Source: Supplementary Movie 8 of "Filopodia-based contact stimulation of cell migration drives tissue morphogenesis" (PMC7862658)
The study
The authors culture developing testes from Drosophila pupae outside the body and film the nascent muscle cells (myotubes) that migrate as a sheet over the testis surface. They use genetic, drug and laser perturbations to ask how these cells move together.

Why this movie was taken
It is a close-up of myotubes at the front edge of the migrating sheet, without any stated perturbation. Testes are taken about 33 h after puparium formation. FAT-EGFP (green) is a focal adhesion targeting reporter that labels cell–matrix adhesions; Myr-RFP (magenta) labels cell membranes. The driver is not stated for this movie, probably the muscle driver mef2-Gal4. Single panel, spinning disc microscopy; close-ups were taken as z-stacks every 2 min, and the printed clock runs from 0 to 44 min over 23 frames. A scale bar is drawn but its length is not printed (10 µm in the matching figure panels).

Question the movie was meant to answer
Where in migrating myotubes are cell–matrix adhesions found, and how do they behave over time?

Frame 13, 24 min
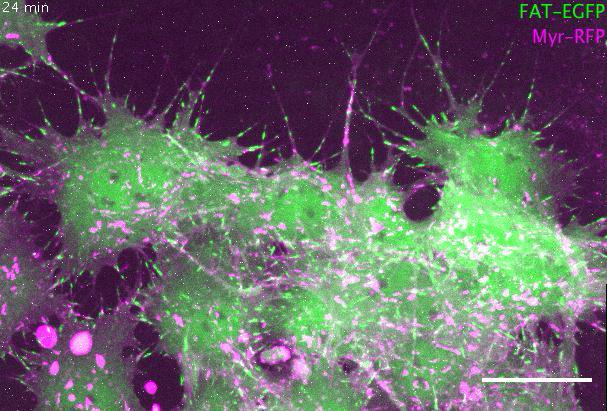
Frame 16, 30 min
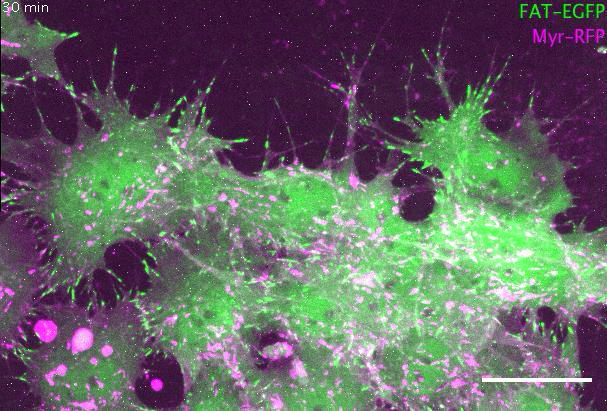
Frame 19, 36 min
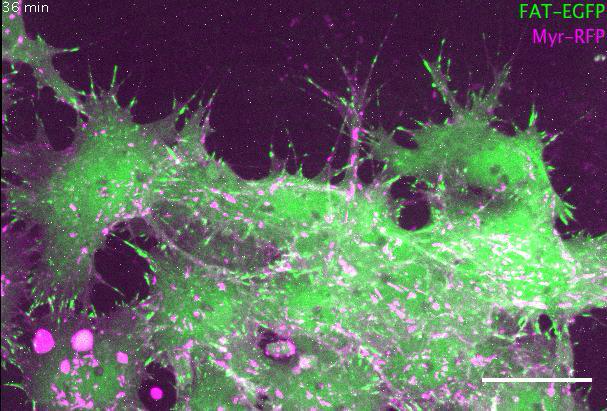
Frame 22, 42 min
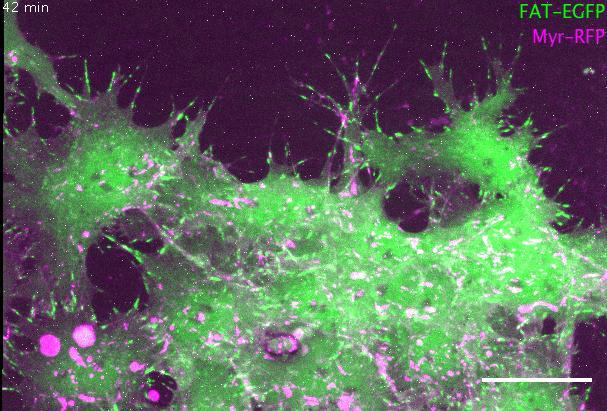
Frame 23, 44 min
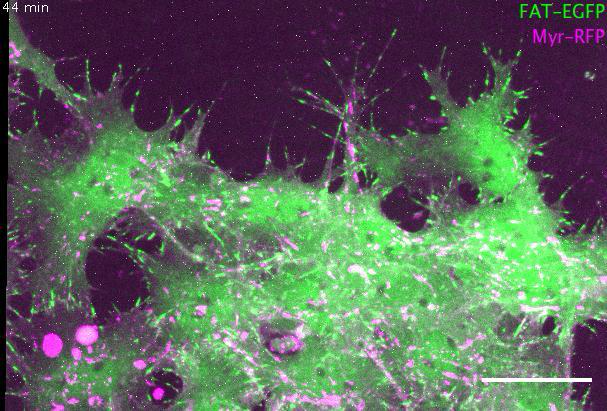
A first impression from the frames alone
The right lobe empties a patch of itself, and a rounded hole then opens within the thinned patch. Frames: from about 30–32 min diffuse FAT-EGFP falls in a zone beside the bay. The zone spreads toward the lobe's front, becomes strand-crossed by 40–42 min, and a small rounded hole lies in it at 42–44 min, separated from the bay hole by streak-bearing strands. Established: very thin regions of spread cells can open rounded apertures when tension wins over membrane and cortex (dewetting-like tunnels in endothelium). Inference: here a gap may be born through a thinned cell, not by two cells parting. That would be a different way to make holes in a migrating sheet. An edge of an overlapping cell sliding away is the main alternative.

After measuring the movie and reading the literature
A migrating muscle sheet dims, then a gap opens
In one place in one movie, a patch at the front of a migrating muscle-cell sheet dims over about ten minutes and a small cell-free hole then appears in it; whether the hole lies between two cells or goes through one cell could not be tested.

The tests that would decide how this hole forms could not be run: the movie is a projection with no single-cell label, no z-sections, and no frame after the hole is resolved. All that follows concerns one event in one testis.

What is seen. At the right of the front, a lobe lies ahead of a brighter following cell. Between 30 and 38 min a zone between them loses FAT-EGFP: its mean goes from 184 to 89, having been 227 at 24 min, while a sheet control does not decline and green background is steady. The dimming later reaches the front lamella. A pit is visible from 36-40 min, almost closes at 42 min, and at 44 min is an oval of about 196 px at background level in both channels. Only that last frame, 1 of 23, passes the empty-space test. The reader's dimming and final hole are confirmed; roundness and a resolved hole at 42 min are not. Dimness was measured, thickness was not.

What it means. The most ordinary reading is a gap between overlapping cells. A brightness step and a faint dark line precede the dimming, and the hole touches the thick body with adhesion streaks at its edge, like other free edges. But my own measurements are mixed. The pit lies about 19 px ahead of the step at 44 min, the step retreats clearly in only 1 of 4 bands, coordinates are not drift-corrected, a second slit never clears, and Myr-RFP shows no traceable junction. I therefore give this reading 0.55, and a hole through one thinned cell 0.22. The cause is untested in either case.

Does it repeat? There is no clean repeat in five movies. In Movie 9, with the same reporter, one dim patch becomes emptier, but it was partly empty before and the threshold is close to background. Another dim oval there persists without an evident opening, so dimming need not end in a hole. Multi-cell gaps are common in Movie 9 and in the LifeAct movies.

What is known. The paper uses Movie 8 for filopodial adhesions and states that migrating myotubes leave gaps in the sheet. Fig. 3, the figure for this experiment, shows such gaps but not dimming before one; other figures and supplementary pages were not opened as images. Endothelial tunnels are similar in shape only. What remains new is a single gap preceded by local dimming, of low interest until cells are labelled one by one.

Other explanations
1) Hole through a thinned part of one myotube (dewetting-like), about 0.22. For: dim material lies on several sides of the pit, and the pit is about 19 px ahead of the step. Against: it touches the thick body and adhesion-lined edge, is oval, and is resolved in one frame. Untested: whether one cell surrounds it.
2) An overlying edge slides off or shifts in height, uncovering a gap already present below, about 0.18. For: the largest drop is in one 2-min interval (184 to 118, f16-17), and overlap is evident. Against: weak signal above background fills the zone before it clears. Needs z-sections.
3) Display, focus or bleaching artefact, about 0.05. Against for green: control sheet and background do not fall. A local focus or height change cannot be excluded.

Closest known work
Nearest, opened: PMC7862658 (source): gaps among wild-type migrating myotubes, with free-edge adhesions and actin cables. Same tissue and kind of gap. What is left as new is only that 1 gap was preceded by about 10 min of local FAT-EGFP dimming.
PMC5769643 (opened, hole/gap passages): holes in the adult testis sheath after cad-N, arm or sqh knock-down; the authors read the cad-N and arm holes as failed adhesion between myotubes. Mutant adults, not live opening.
PMC5490010 (opened, passages): toxin-triggered tunnels through endothelial cells after actomyosin relaxation, with an edge actomyosin cable. Similar in shape only; there the tunnel is shown to be transcellular.
PMC10959525 and PMC13469578 (abstract openings only): tunnel mechanics, and a model of spontaneous holes in cell monolayers.

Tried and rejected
Withdrawn from my first draft: that Movie 9 repeats the sequence. Its pixels below 57 were already 128, 202 and 145 at f26-36 before the low of 32 at f41 and rise to 433 at f61; later they fluctuate (183, 20, 152 at f86-96). The fixed threshold lies close to background (53-55) and the large gap reads only 56-58 at its 5th percentile, and the ROI is not drift-corrected. It is a partly open gap that changes, not a clean birth.
Withdrawn: that both pits lie on the cell boundary.
Dim patches without a hole are also seen: an oval in Movie 9 stays dim from f1 to f91 without an evident opening, and a dim area in the left-centre of Movie 8 at f18-23 stays covered. These were seen, not measured, so dimming does not reliably lead to a hole.
Lobe green sum 2.20M to 1.97-2.03M (f16-23) cannot test cytoplasm flow: saturation and other cells enter the ROI. Movie 9 background in a check drifted onto cells; replaced in a check.

